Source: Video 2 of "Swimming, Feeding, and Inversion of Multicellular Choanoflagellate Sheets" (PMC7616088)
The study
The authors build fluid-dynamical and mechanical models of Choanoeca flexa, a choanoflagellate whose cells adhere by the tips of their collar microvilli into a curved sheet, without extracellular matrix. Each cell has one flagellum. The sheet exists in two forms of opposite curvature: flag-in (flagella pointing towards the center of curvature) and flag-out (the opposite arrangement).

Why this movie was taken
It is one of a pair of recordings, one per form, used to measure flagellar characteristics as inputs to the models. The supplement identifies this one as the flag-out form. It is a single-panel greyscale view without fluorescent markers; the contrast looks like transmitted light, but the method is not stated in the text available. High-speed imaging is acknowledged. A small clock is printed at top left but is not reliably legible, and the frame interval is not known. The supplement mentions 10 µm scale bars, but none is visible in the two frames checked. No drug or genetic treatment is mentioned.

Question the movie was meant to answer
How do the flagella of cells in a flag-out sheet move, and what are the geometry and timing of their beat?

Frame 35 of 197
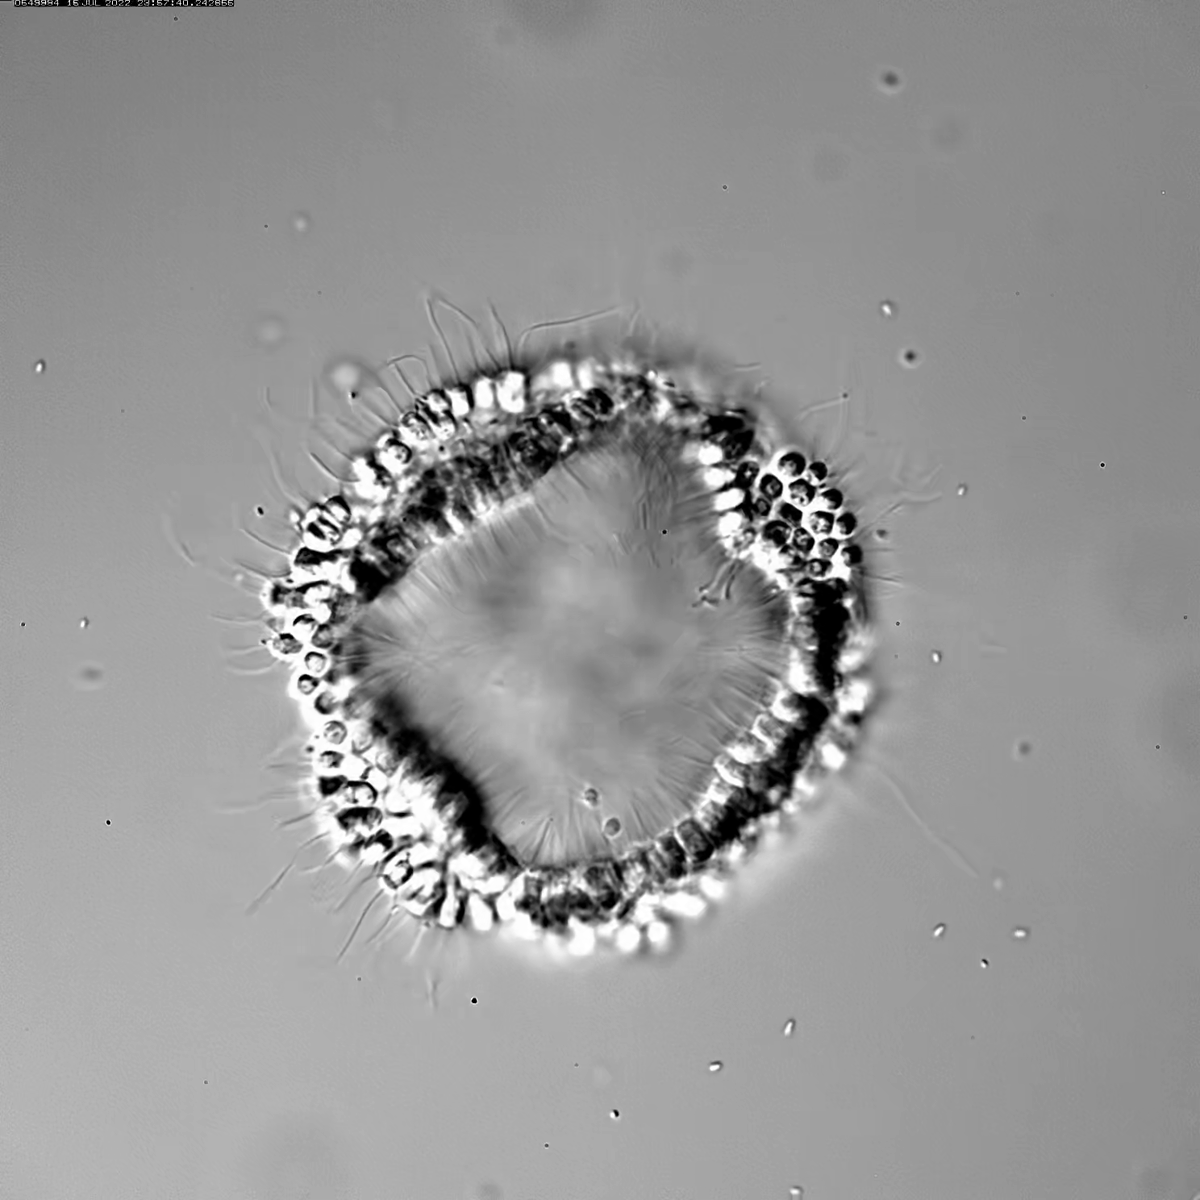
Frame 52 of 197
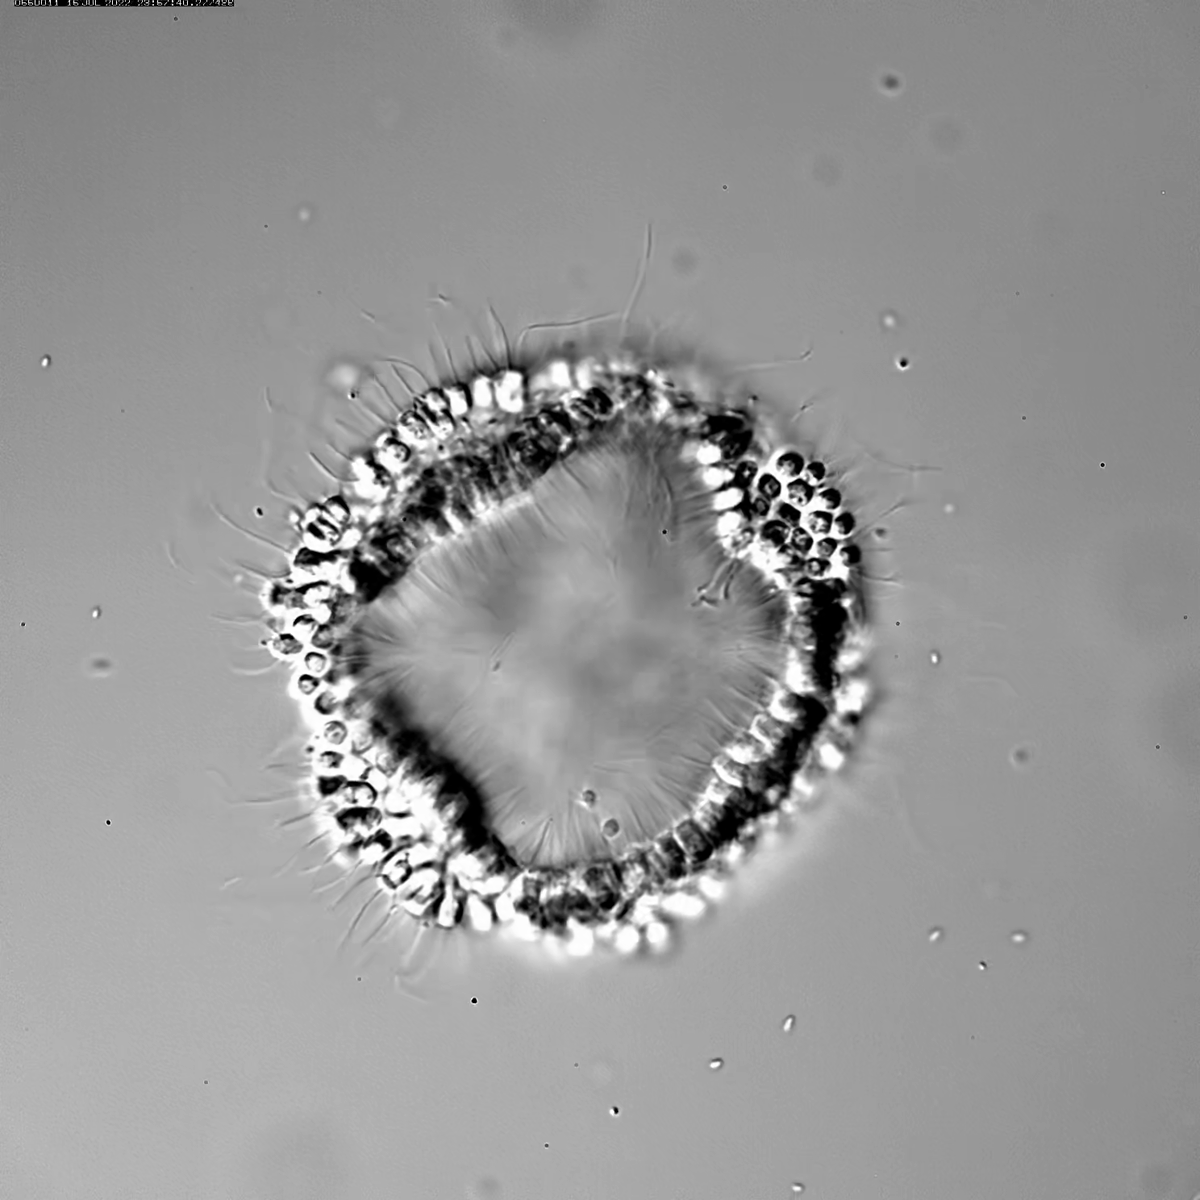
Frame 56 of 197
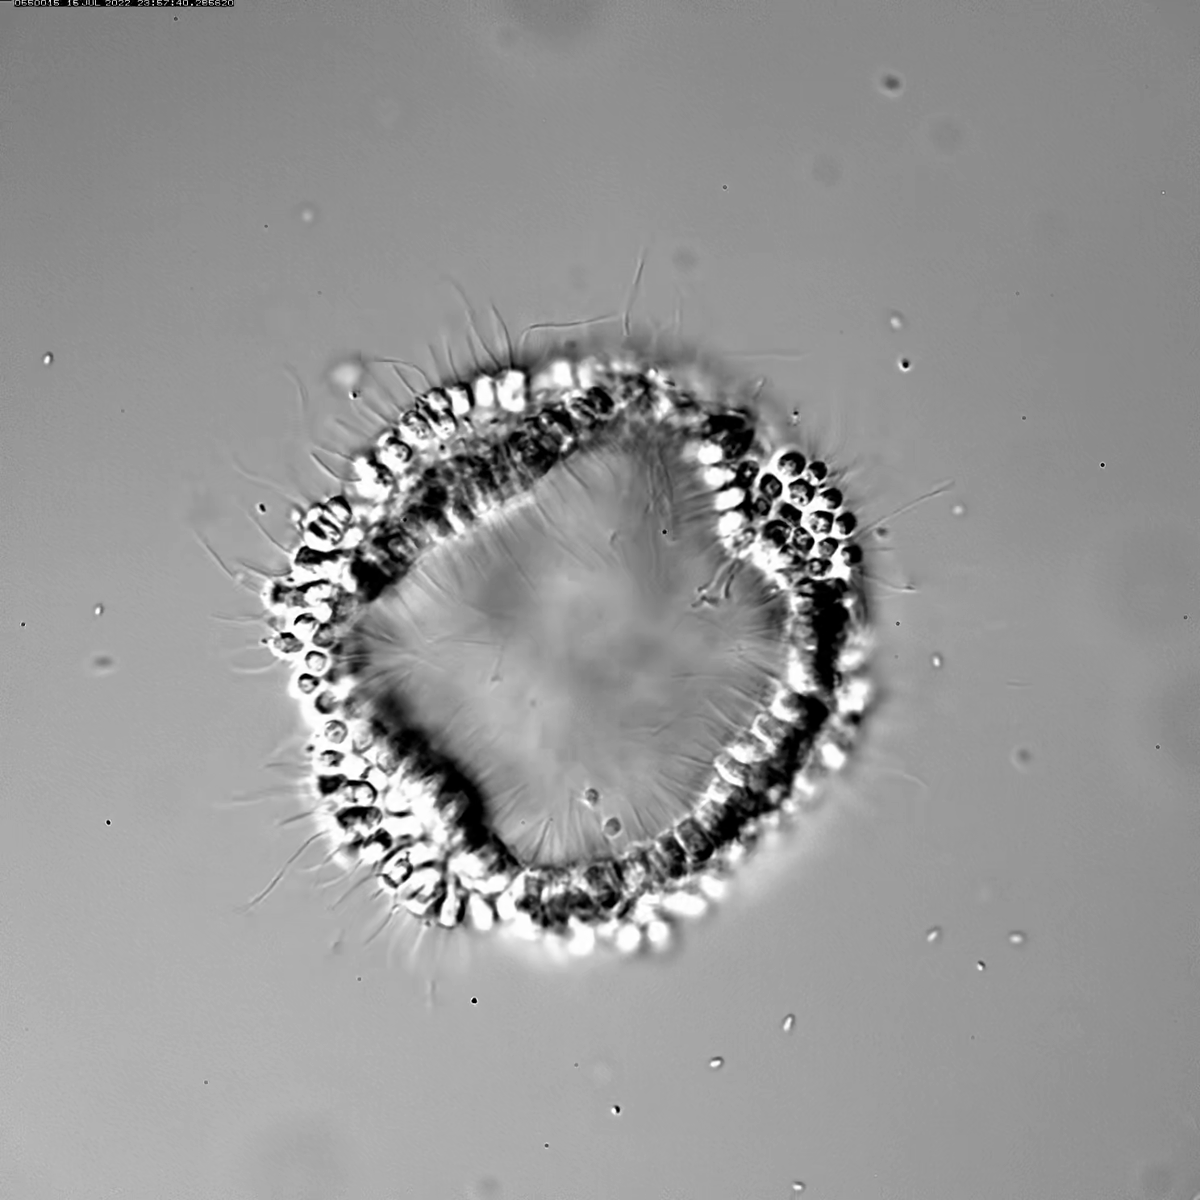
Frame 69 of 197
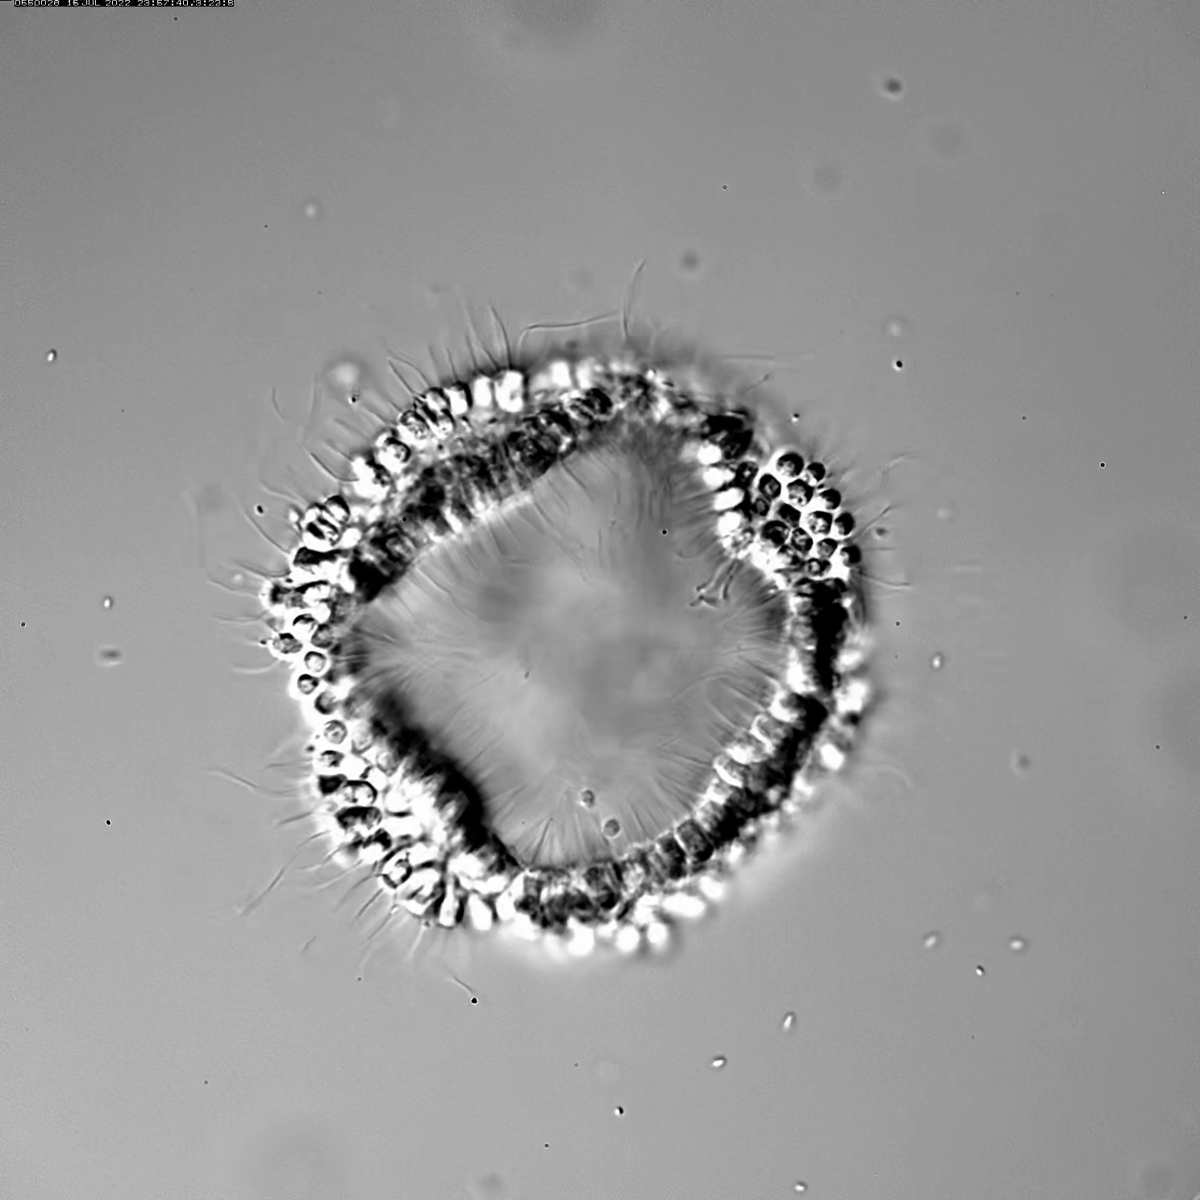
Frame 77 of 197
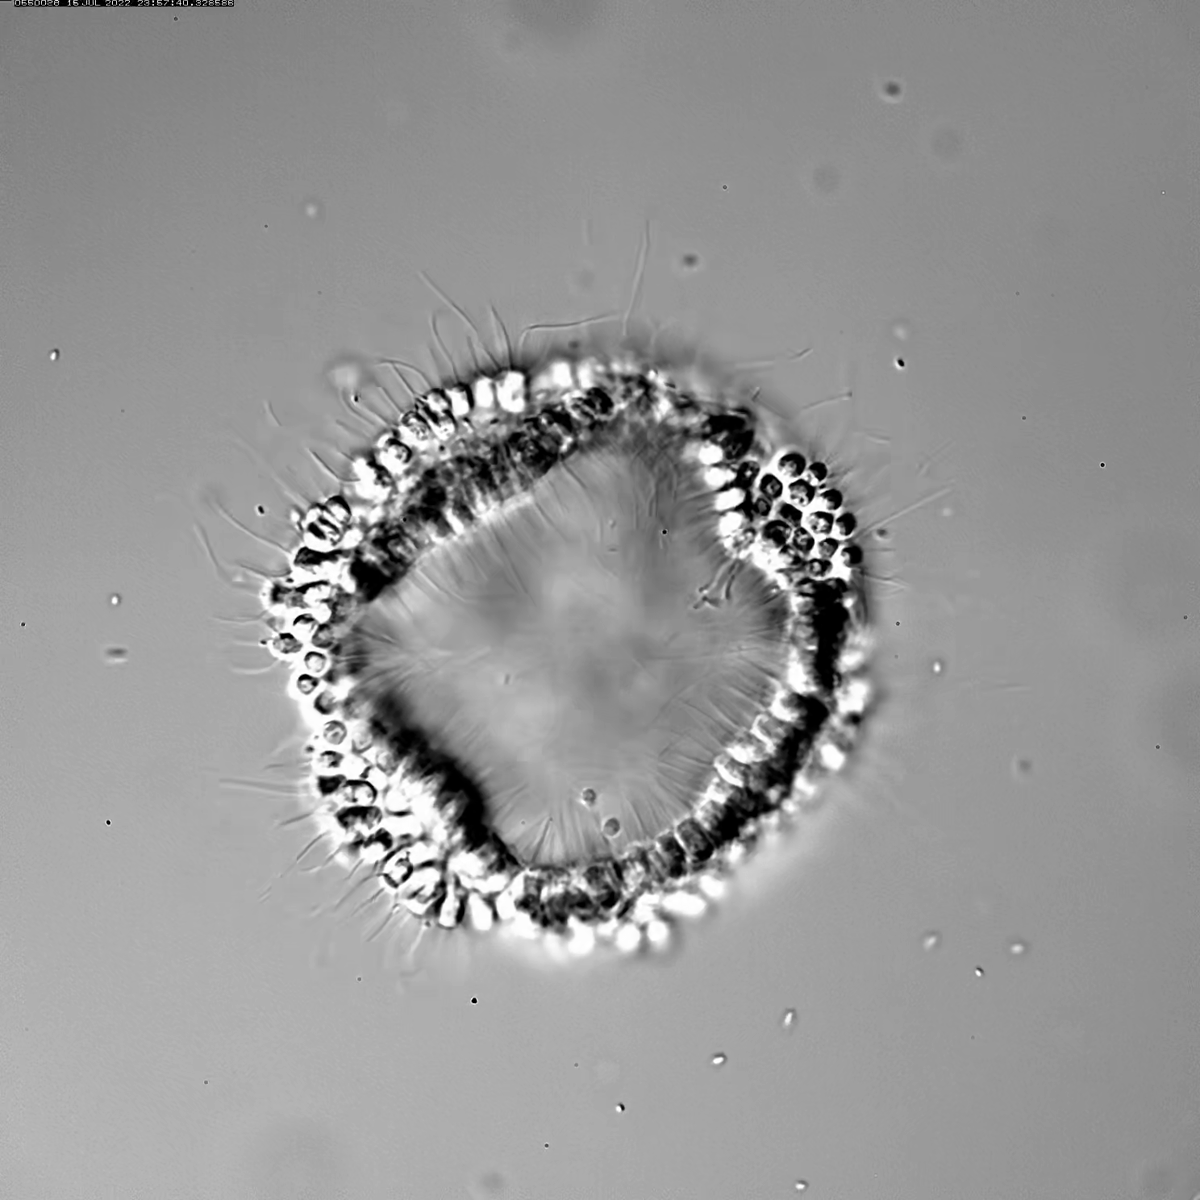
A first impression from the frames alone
One flagellum beats with long rests: it leans over, holds stiffly along the sheet, then restarts with a bend from its base. Seen: the flagellum sinks in a stiff arc, lies along the rim almost still from about frame 35 to 110, and rises as a bend travels out from its base (about 111-126). It then leans back (147), rests again, and starts the same basal bend at frame 197. By the printed clock the rises are about 0.17 s apart, while its neighbour hooks over about every 30 ms. Inference: the cycle of stiff lean, rest and basal bend looks more like a slow, asymmetric, cilium-like stroke or intermittent activation than a slowed version of the neighbours' wave. The background mentions no resting flagella, and averaged beat inputs to a model would hide them. Only one full cycle and the start of a second are visible. Damage, contact with the sheet or obstruction by a neighbour could also explain it.

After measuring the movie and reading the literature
One flagellum pauses while its neighbours keep beating
In one sheet of choanoflagellate cells whose whip-like flagella mostly beat about 20-50 times a second, a single flagellum was seen to lie bent and nearly motionless for over a tenth of a second and then restart with a new bend from its base; why it pauses is not known.

What cannot be settled comes first: this is one flagellum in one clip of 0.4 s, and no test of cause (calcium, touch, focal stack, long recording) is possible here. The pause is seen; its mechanism is inferred.

Choanoeca flexa cells each drive water with one flagellum. The source paper gives every cell the same steady force, using a mean beat of 43 Hz in the flag-out sheet. The first reader noticed one flagellum on the upper rim that seems to rest. It does.

The printed clock gives about 486 frames per second without sign of lost frames. The flagellum leans to the right over about 35 frames and then lies along the sheet until about frame 110. For 130 ms its angle varies by only 1.2 degrees SD near the base and 0.5 further out. The same method gives 8-10 degrees for its right-hand neighbour, so it detects beating when beating is there. At frames 109-112 the base straightens while the outer part stays put; the bend then runs outward and nears the tip by about frame 138. The flagellum leans and rests again, and the same basal bend begins at frames 194-197. The two restarts are about 0.175 s apart, while the neighbours beat at about 44 and 32 Hz. Fifteen other measurable patches beat at 22-52 Hz. No second clear pausing flagellum was found; one faint patch is unresolved.

During the rest a sharp bend sits at the base and tightens slowly, as if half a beat had begun and stalled. The lean settles in 36-48 ms, which elastic relaxation alone could give, so an active cilium-like stroke is not required. I put intermittent, stalled beating at about 50%.

Some evidence is against or neutral. The tip overlaps the beating neighbour during the rests. A small basal wobble of about 1 degree near 14 Hz remains unexplained. Both restarts occur at similar phases of the neighbour's beat, but chance gives that one time in three. Against simple contact, both leans start before overlap, and the shaft carries almost none of the neighbour's rhythm. Contact could still prolong the pause, and an unhealthy cell cannot be excluded.

The paper reports no pauses, and a five-cycle average from this clip would miss this cell. Video 1 cannot test it. The nearest paper opened shows irregular, uncorrelated beating in S. rosetta colonies. What remains new is one well-resolved hold-and-restart in C. flexa: real, modest, and worth a longer recording.

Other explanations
(1) Contact holds or prolongs the pause (~28%). For: the tip overlaps the right neighbour in projection throughout most of both rests, and the shaft emerges at a collar rim. Against: the lean begins before overlap (2 of 2); movement at that neighbour's 43.7 Hz is only 0.15-0.27 deg in the resting shaft; the base moves before the tip. A slightly larger 0.5-0.7 deg component at the left neighbour's ~32 Hz at R=35-60, near tracking noise, allows weak shaking by flow. Both onsets fall at similar phases of the right neighbour (difference 0.17 cycle), but chance gives this 34% of the time, so it supports neither side. 
(2) Damaged, unhealthy or growing cell (~15%): not testable; visible length 110-140 px and a full large bend speak mildly against. 
(3) Beating out of plane during the rest (~4%): against, the shaft stays sharp from ~23 to 115. It does fade at ~116-127, so the restart has an out-of-plane part. 
(4) Two flagella confused, repeated frames or compression (~3%): against, 1-2 frame tracking through the restart while neighbours and particles move.

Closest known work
Nearest opened: PMC7616083. S. rosetta colonies at 500 fps; single flagella beat stochastically, with surprisingly variable frequency and negligible cross-correlation. Same: independent, irregular flagella in a choanoflagellate colony. Left as new: a resolved held posture with a base-first restart, in 1 flagellum of C. flexa. 
PMC7616081 (opened at keyword passages): noisy interbeat intervals in Chlamydomonas, waveform noise greatest at the switch between power and recovery strokes, more erratic under stress. Relevant as a stress precedent; no long rests in those passages. 
PMC9671500 (opened at keyword passages): planar, sinusoidal beat in S. rosetta; no pauses there. 
PMC11962469 (opened at keyword passages): sponge choanocytes 26 +/- 9 Hz; no pauses there. 
PMC7595685 (abstract only): Leishmania switches between symmetric and asymmetric beats. 
From memory, not found in ten searches, so untested leads: calcium-linked quiescence of sea urchin sperm with a sharp basal bend, and flagellar arrest in S. rosetta. If right, pausing is a known kind.

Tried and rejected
Out-of-plane beating in the rest: rejected. Dropped or repeated frames: rejected. Tip release as trigger: not favoured, base moves first. Phase-locking to the right neighbour: phase difference 0.17, chance 0.34, undecided. Driving of the shaft by that neighbour at 43.7 Hz: 0.15-0.27 deg, negligible. Second slow flagellum: a long faint one at lower right beats near 30 Hz; other slow patches were particles or beating flagella, with one faint patch unresolved. Minimum-cost tracing failed at the restart. No micrometre values are given: the Fig. S1 scale bar and the stated 40x optics did not agree.

